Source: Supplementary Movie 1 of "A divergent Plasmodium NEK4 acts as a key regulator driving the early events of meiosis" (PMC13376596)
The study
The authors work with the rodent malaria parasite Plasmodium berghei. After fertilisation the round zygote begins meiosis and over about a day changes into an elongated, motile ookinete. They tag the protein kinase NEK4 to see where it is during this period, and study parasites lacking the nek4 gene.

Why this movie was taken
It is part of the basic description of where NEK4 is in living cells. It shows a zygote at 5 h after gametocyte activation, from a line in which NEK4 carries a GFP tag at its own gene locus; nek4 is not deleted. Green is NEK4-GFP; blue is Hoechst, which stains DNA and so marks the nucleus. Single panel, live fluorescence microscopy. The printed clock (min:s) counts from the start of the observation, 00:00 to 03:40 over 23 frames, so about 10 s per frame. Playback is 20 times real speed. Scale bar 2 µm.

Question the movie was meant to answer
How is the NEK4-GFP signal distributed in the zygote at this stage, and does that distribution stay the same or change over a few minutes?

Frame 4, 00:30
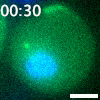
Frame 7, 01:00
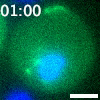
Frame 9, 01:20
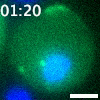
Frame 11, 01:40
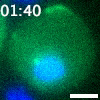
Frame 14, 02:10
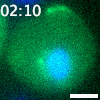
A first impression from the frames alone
The nuclear movement looks like a regular swing with a period near 90 s. Seen: judged by eye from the sheets, the nucleus lies furthest toward one flank at about 00:20-00:30 and 01:50, and furthest toward the other at about 01:20 and 02:50. It is on its way back at the end. The two extremes on each side are therefore both about 85-90 s apart, with swings of roughly 0.6-1.3 µm, while the crescent hardly moves. The notes call the movement intermittent and do not mention a period. Known: in fission yeast meiosis, dynein and microtubules swing the nucleus to and fro and this helps homologues pair. Inference: a zygote in meiosis could have a similar oscillator, which would be faster in this small round cell. Only about two cycles are visible, so regularity could be chance.

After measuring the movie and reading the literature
Nucleus wanders in zygote; no proven regular beat
In one fertilised malaria parasite the nucleus really does shuttle from side to side within minutes, but the apparent 90-second rhythm is about as strong as random wandering can give, and none of 26 moving parasites at an earlier stage had its strongest rhythm near 90 seconds.

What is missing comes first: the claim concerns a 5 hpa zygote and rests on one cell for 220 s. No second 5 hpa cell was measured, and no inhibitor or fixed control exists in the movies I opened.

After fertilisation the Plasmodium berghei zygote enters meiosis, and the source paper reports that its nucleus moves, led by the microtubule-organising centre and resembling the fission-yeast horsetail movement. The first reader proposed something sharper, a regular swing near 90 s.

The movement is real in this cell. The Hoechst centroid, measured against the NEK4-GFP crescent, turns at the times the reader named. The nucleus covers about 1.5 µm while the crescent shifts about 0.2 µm, and nuclear area and brightness are steady. In Movie 2, four of five low-green blue objects move about ten times more slowly than the zygote nuclei; the fifth moves as fast, apparently a loose cell. Two knockout nuclei take smaller steps than two controls, though one drifts as far as a control.

The regularity is not established. Legs last 60, 30, 60 and 50 s and span 1.02, 0.56, 1.02 and 0.89 µm, with a drift. Along x a sinusoid fits best at 94 s (R2 0.61), but shuffled steps do as well within 60-120 s in about 9% of trials, and autoregressive nulls in 5.5-9%. Two results point the other way: p is about 0.03 in the 80-100 s band chosen after looking, and y gives 0.012-0.025 within 60-120 s. But y fits best at 124 s, so the axes disagree. An injected 90 s swing would nearly always pass the x test; the real track does not.

At 2 hpa, 0 of 26 moving zygotes in Movie 2 have their best period at 80-100 s, and one of 26 is nominally significant there, as chance predicts. An injected swing is recovered in 81%. Nine percent of 220 s windows, from 13 of 26 cells, look at least as periodic as Movie 1. Movie 3, a crop of Movie 2, has a nominal 80-100 s signal (p 0.004-0.006) on its minor axis only.

The best account is confined, irregular nuclear movement, already reported by the authors, who score percent moving nuclei and, in the passages and figures I saw, give no period. Its motor is untested here. A later-arising oscillator at 5 hpa remains possible at about 7%; longer 3D tracks at that stage would decide it.

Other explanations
1. True ~90 s oscillator at 5 hpa (~8%). For: x R2 0.61 at 94 s, p ~0.03 in the post hoc band; Movie 3 minor axis p 0.004-0.006 at 80-100 s. Against: unequal legs, drift, p 0.055-0.09 for 60-120 s in x, y best at 124 s, 0 of 26 at 2 hpa.
2. Irregular swinging with a loose 1-3 min timescale but no fixed period (included in the 86%; not separable from confined random motion here). For: y p 0.012-0.025 at 60-120 s; the paper's MTOC-led back-and-forth. Against: Movie 2 step autocorrelation has no negative lobe.
3. Cell rolling, stage drift or focus change (~3%). Against: crescent moves ~0.2 µm, area steady. For: in Movie 3 the crescent does shift after about 08:00.
4. Brownian motion or centroid noise alone (~3%). Against: noise ~0.12 µm v legs of 0.56-1.02 µm; 4 of 5 low-green objects ~ten times slower. For: one such object is as fast as zygotes, and one knockout nucleus drifts 0.6-0.7 µm per axis, similar to a control.

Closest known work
Nearest, opened: PMC13376596 (source). Same: moving zygote nucleus with a stationary peripheral signal and the horsetail analogy. Left as new: only a numerical period, which is not supported here. Preprint PMC12776498 (opened): same, no period in passages read.
PMC4831013 (opened): S. pombe horsetail SPB speed 6.2 µm/min, ~2 with microtubule drug, 0.52 fixed. Same kind of movement, other organism; here ~1.15 µm/min along x.
PMC1885245 (opened) and PMC9140367 (opened): reviews of oscillating or rotating meiotic nuclei; no Plasmodium movement in passages read.
PMC13439184 (keyword look): no match. PMC2671556 (Vogel 2009): not available. PMC4263375: search result only.

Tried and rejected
Crescent centroid reference: noisy, replaced by image registration.
Movies 8-11: 10 real frames over 90 s, too short for a period. Movies 9 v 11 amplitude: steps 4.2 and 3.6 px v 1.6 and 1.7 px, but ranges overlap (control 7.9 x 10.1 and 22.3 x 12.0 px; knockout 2.7 x 5.2 and 8.8 x 9.1 px), two cells each and no cell registration, so weak.
Movie 3 x signal (best 98 s to 07:00, 136 s over the full movie; p 0.004-0.006 at 80-100 s, 0.73-0.85 at any period; range 0.4-0.5 µm): minor axis only, null ignores confinement, and y best is 156-160 s with 80-100 s p 0.06-0.09.
Reader's two-equal-spacings criterion: met by 83%, 29%, 2% of step-shuffled tracks at prominence 0.15, 0.3, 0.5 µm; at 0.3 and 0.5 the real track has two peaks but one interior trough, so does not itself meet it.
Movie 2 tracks were automatic and not each checked by eye; the scale bar was one track and was excluded.
Movie 7 (5 hpa): not opened.

